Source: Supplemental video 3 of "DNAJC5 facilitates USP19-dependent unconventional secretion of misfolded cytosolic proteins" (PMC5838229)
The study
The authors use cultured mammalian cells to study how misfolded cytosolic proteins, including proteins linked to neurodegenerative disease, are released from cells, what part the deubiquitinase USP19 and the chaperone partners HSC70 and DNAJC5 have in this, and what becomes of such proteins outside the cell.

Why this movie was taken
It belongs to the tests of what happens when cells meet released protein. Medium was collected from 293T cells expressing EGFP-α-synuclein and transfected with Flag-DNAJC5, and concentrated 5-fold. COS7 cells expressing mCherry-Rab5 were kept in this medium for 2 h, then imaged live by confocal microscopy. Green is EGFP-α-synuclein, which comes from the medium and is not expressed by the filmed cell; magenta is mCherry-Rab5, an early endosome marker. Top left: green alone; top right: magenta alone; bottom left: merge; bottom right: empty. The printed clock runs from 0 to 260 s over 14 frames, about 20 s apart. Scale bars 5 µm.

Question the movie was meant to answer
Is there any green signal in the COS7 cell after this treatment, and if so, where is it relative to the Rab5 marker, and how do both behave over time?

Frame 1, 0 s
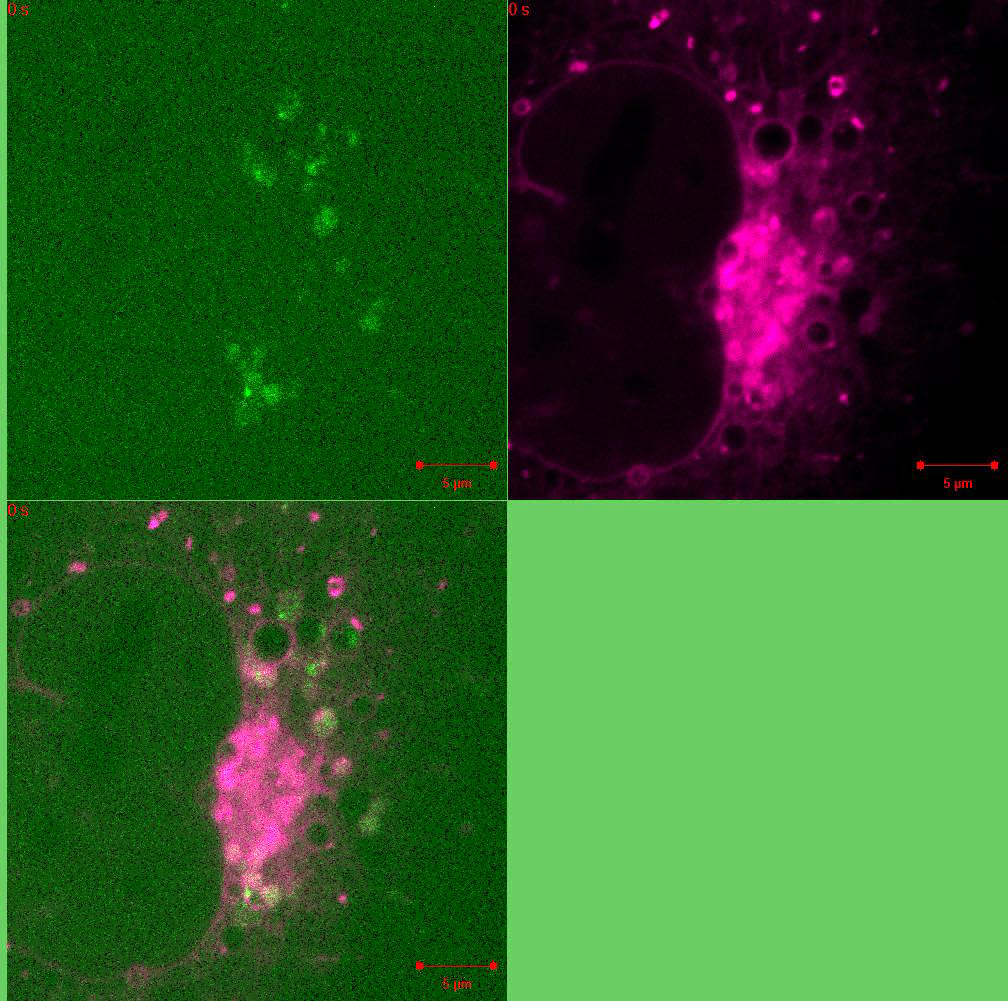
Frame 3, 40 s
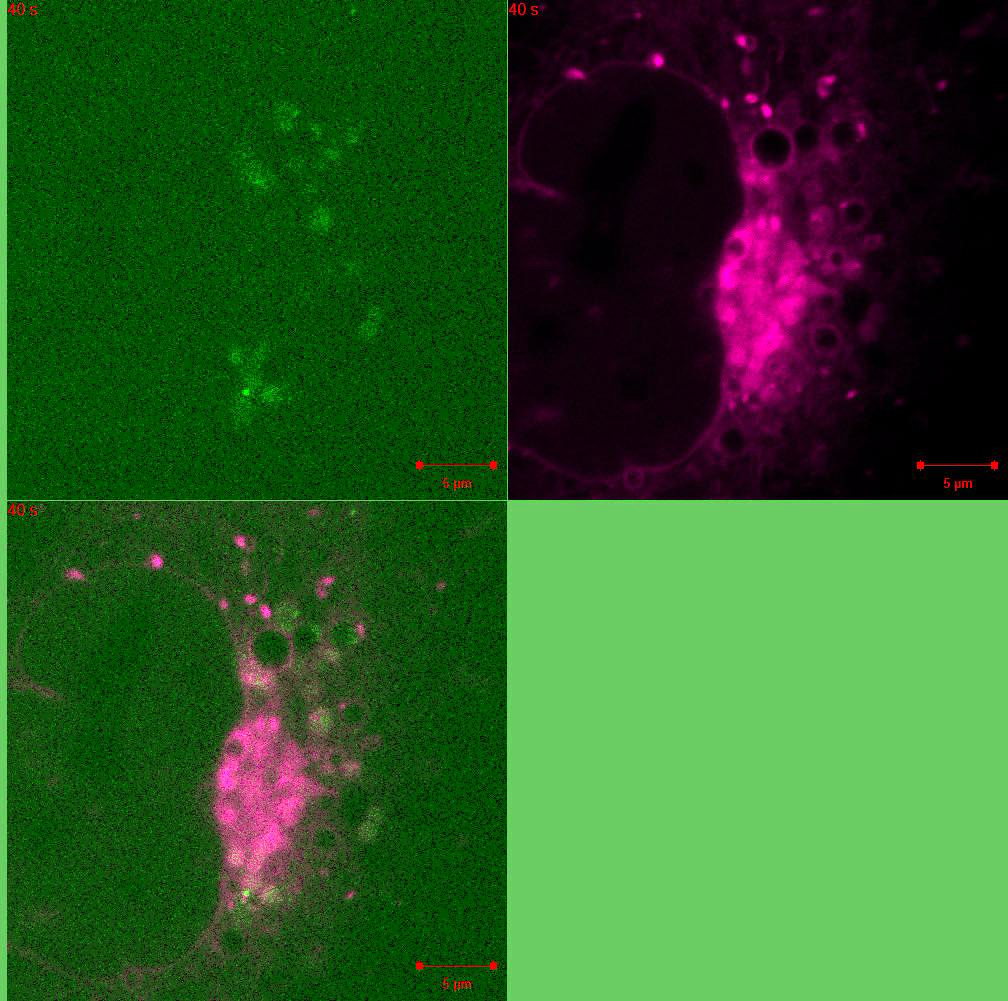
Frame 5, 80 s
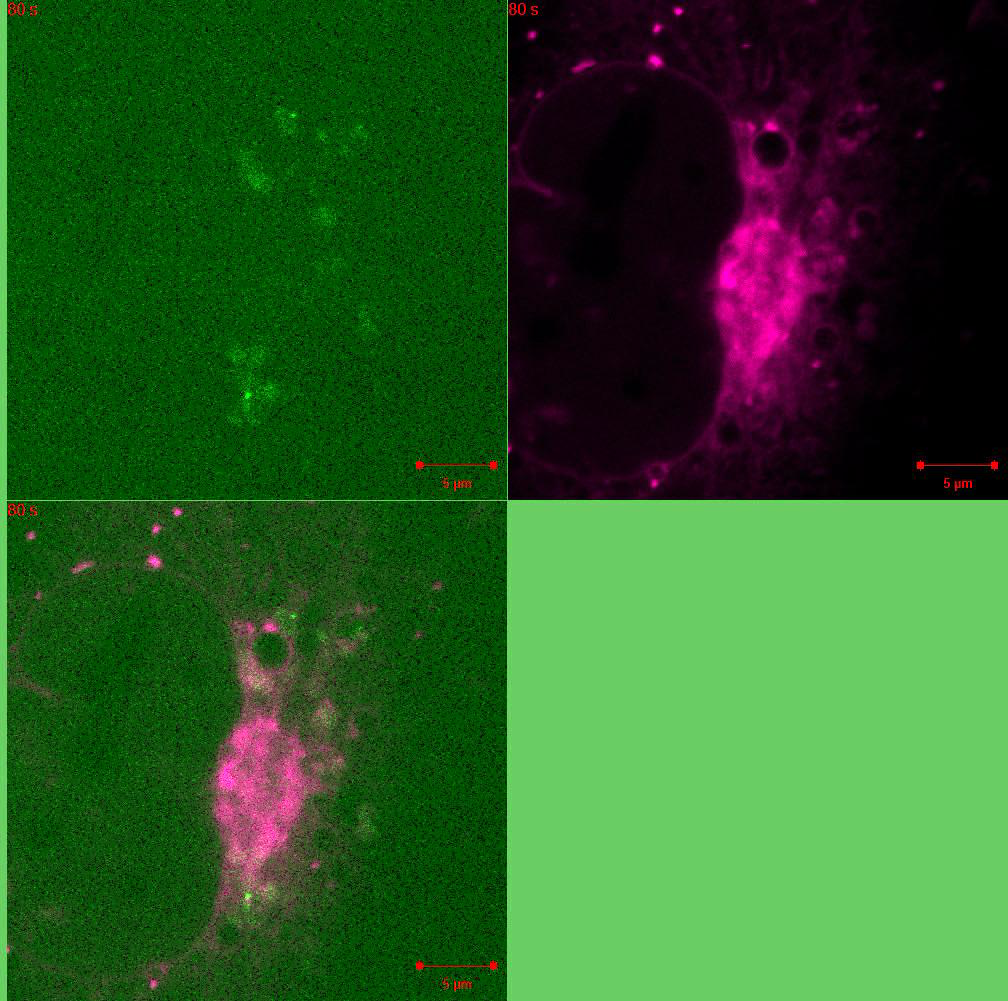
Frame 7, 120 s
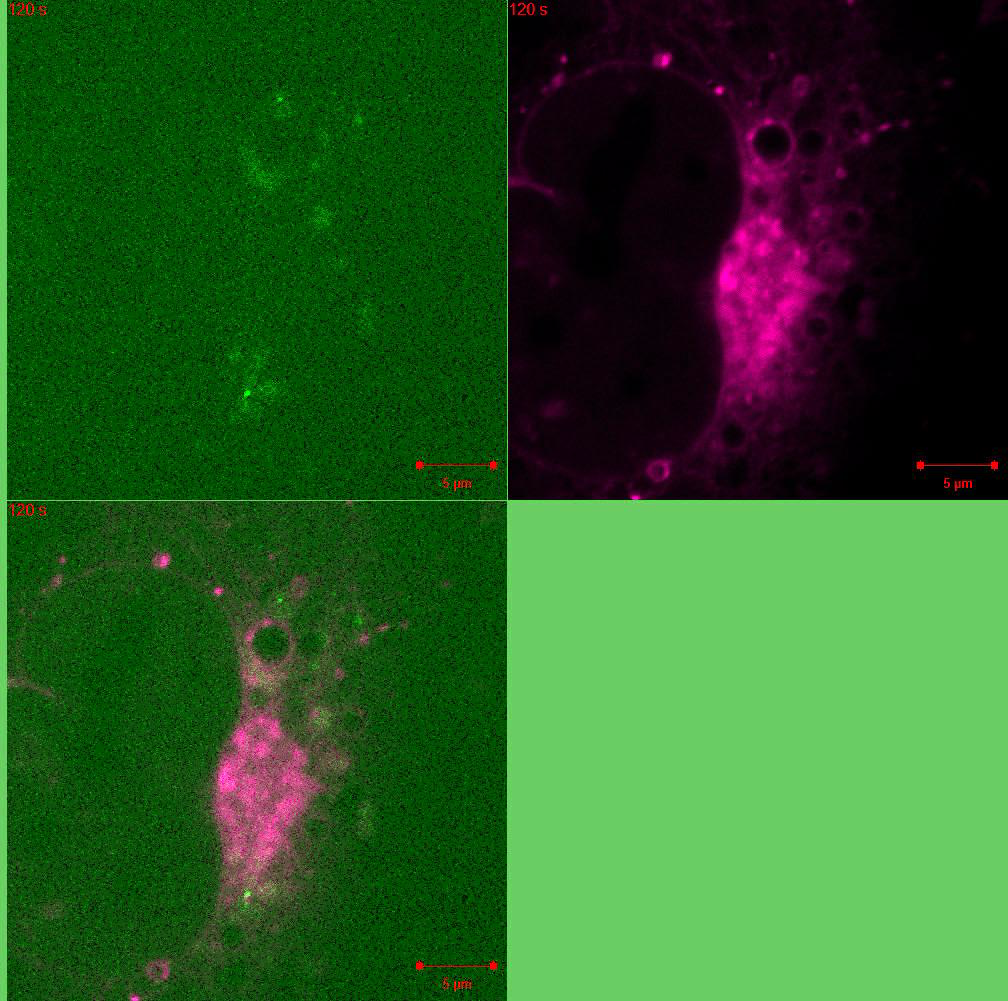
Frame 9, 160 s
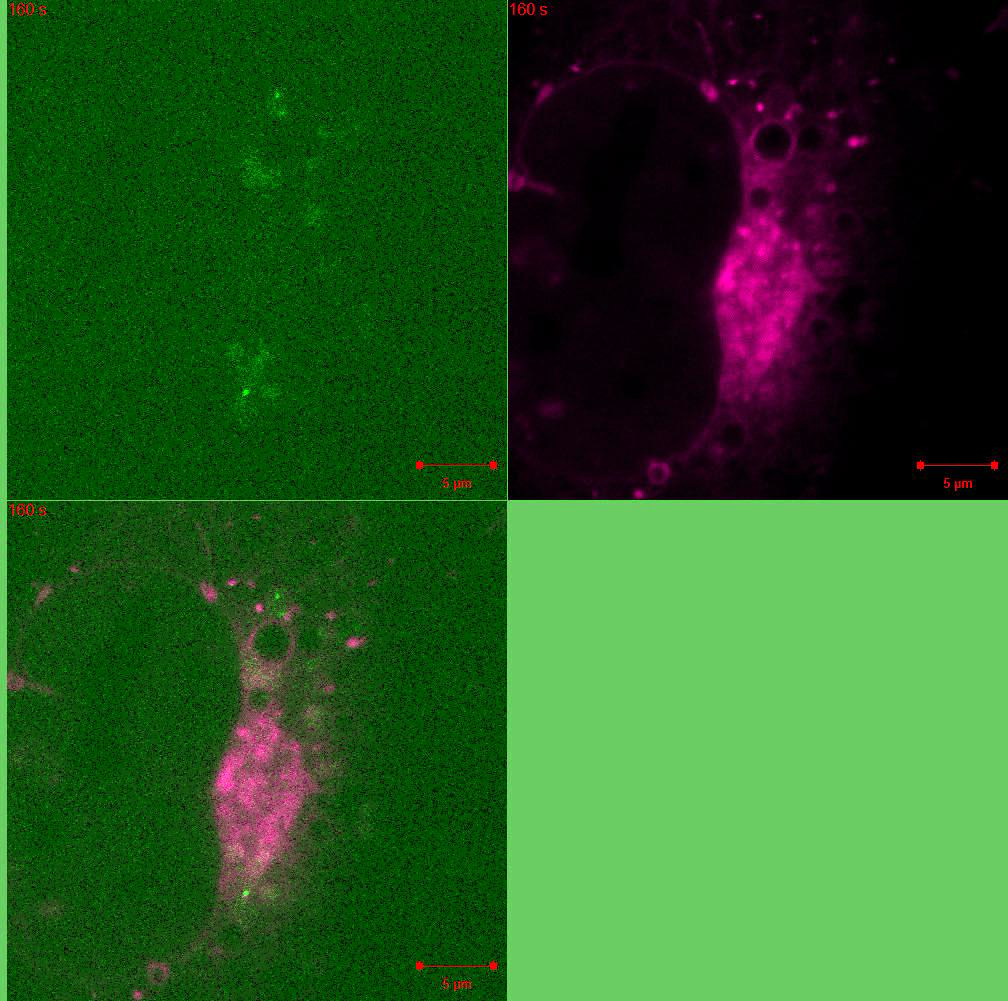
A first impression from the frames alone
Α-Synuclein bodies outside the cluster carry mCherry signal that looks filled, not rimmed. Seen: several α-synuclein bodies outside the cluster coincide with dim, fairly even mCherry patches, while vacuoles of similar or slightly larger size in the same frames show resolved hollow Rab5 rims. Known: Rab5 acts on the cytosolic face, so a body of 1-2 µm should look like a ring at mid-plane, and mCherry tolerates acid and proteolysis better than EGFP. Inference: the overlap here may not mean early endosome identity. The mCherry could be inside the lumen (Rab5 taken in by autophagy or into intraluminal vesicles), the body could be a cluster of tiny Rab5 vesicles or a vesicle cut near its top, or broad autofluorescence could fill both channels. This changes how the main colocalisation is read.

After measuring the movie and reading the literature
Some α-synuclein bodies look filled with red, not rimmed
In one filmed COS7 cell, three of seven green α-synuclein bodies outside the main endosome cluster are filled with signal in the red Rab5 channel, while vacuoles of similar or larger size show a complete red rim, so for those three the overlap alone does not show that they are ordinary early endosomes; what the red is remains untested.

The tests that would settle the cause are missing: no z-stack, lysosome marker, untreated cell or mCherry-free cell exists for this movie. What follows separates what is seen from what is inferred.

Rab5 sits on the cytosolic face of endosomes, so a micrometre-sized vesicle cut through its middle should look like a red ring around green cargo. Seen: in one cell, 3 of 7 green bodies outside the cluster in frame 1, including the outermost, are filled with red; 4 of 7 show little or none. In frames 1-5 none of the 15 body-frames of these three shows a ring, while the same search finds a full ring in 25 of 25 frames of five vacuoles. Smaller rings also show a dip, and a modelled shell of these sizes should too unless cut well off-centre. Overlap for the group exceeds chance. Against a simple reading, the largest body is uneven with an eccentric red spot, and two other green bodies lie at the edge of hollow vacuoles. The finding therefore holds for a minority of bodies.

Inferred: the red may be acid-resistant mCherry inside an endolysosomal compartment (about 32%), unresolved Rab5 vesicles packed on the body (about 28%), or autofluorescence in both channels (about 25%). These are nearly level. Bleed-through is excluded, since the brightest Rab5 structures carry no green. Differing red/green ratios speak against a single pigment. Fading speaks the other way: in A and B red fades about as fast as green and faster than surrounding mCherry. In the outermost body fading cannot be interpreted, because its surroundings dim equally fast.

The paper says the green was "partially co-localized" with Rab5. Fig. 8c is too coarse to show shape and has no untreated cell. In Fig. 8a recombinant GFP1-10 at 2-5 min is surrounded by EEA1 rings, part-rings and clumps, and in Fig. S8A by 60 min it lies beside or in LAMP1 rings. By 2 h some α-synuclein could be past early endosomes, but that was a different cargo and is not tested here. The other two movies contain neither this cargo nor this marker, so repetition is not testable.

The nearest opened paper shows mCherry persisting in lysosomes for luminal fusions; α-synuclein reaching early and late compartments is also known. What is left is a caution about three bodies in one cell: their red overlap should not be read as early-endosome identity without those controls.

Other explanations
(1) Small Rab5 vesicles or tubules clustered on the body, below resolution: about 28%. For: eccentric bright spot in A; two lobes in C; in the paper's Fig. 8a, EEA1 around GFP1-10 is often a clump of small pieces as well as rings. Against: B and C are smooth and follow the green outline (pixel correlation 0.56-0.86). Needs higher resolution.

(2) Autofluorescence in both channels: about 25%. For: dim green, no untreated cell shown, and in A and B both colours fade together and faster than nearby mCherry. Against: variable red/green ratio; F has green with no red excess; different textures in A. Could still hold for some bodies. Needs untreated and mCherry-free cells.

(3) Ordinary Rab5 shells cut near the cap: about 12%. For: single plane, section about 1 µm. Against: three bodies would all need to be well off-centre through five frames while 25 of 25 vacuole-frames show full rims. The vacuoles are mostly larger than B and C, which weakens this. Needs a z-stack.

(4) Bleed-through: about 3%. Against: the brightest Rab5 puncta and cluster have no extra green (79-84 against background 80-81), and bright green F has no red excess.

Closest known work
Nearest opened: PMC3931630 (passages). Same: mCherry can be freed from fusions and stays fluorescent in lysosomes. Differs: luminal lysosomal proteins, not Rab5, no α-synuclein.
PMC5838229 (opened, source): same movie, reports partial Rab5 overlap. Left as new: only the filled shape in 3 of 7 outside bodies, and the caution it implies.
PMC6345801 (opened, passages): exogenous α-synuclein overlaps EEA1, Rab11, LAMP1, LAMP2A and LysoTracker in H4 cells; same broad route, no Rab5 rim/fill test in the passages read.
PMC9809949 (opened, passages, a check, same lab): autofluorescent storage bodies in under 0.5% of wild-type HEK293T cells under UV; relevant to rival 2 but a different cell and excitation.
PMC11914609 and PMC10624656: search openings only, not opened (enlarged Rab5 endosomes after ESCRT loss; lysosomal autofluorescence in microglia).

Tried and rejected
Bleed-through: rejected.
Chance overlap: rejected for the group of bodies, though about half the bodies individually show no red excess.
Poor resolution as a general cause: rejected, smaller rings show dips.
Repeated frames: none; every consecutive pair differs.
Fading as a test of fluorophore: inconclusive, confounded by uneven signal loss and clipping.
Red tracking of H and partly D wandered, so these two are not counted.
My first draft called the finding fully confirmed; the 3 of 7 count narrowed it.
Searches 18, 19, 22-25, 30, 31 found no report of filled Rab5 signal in α-synuclein bodies.

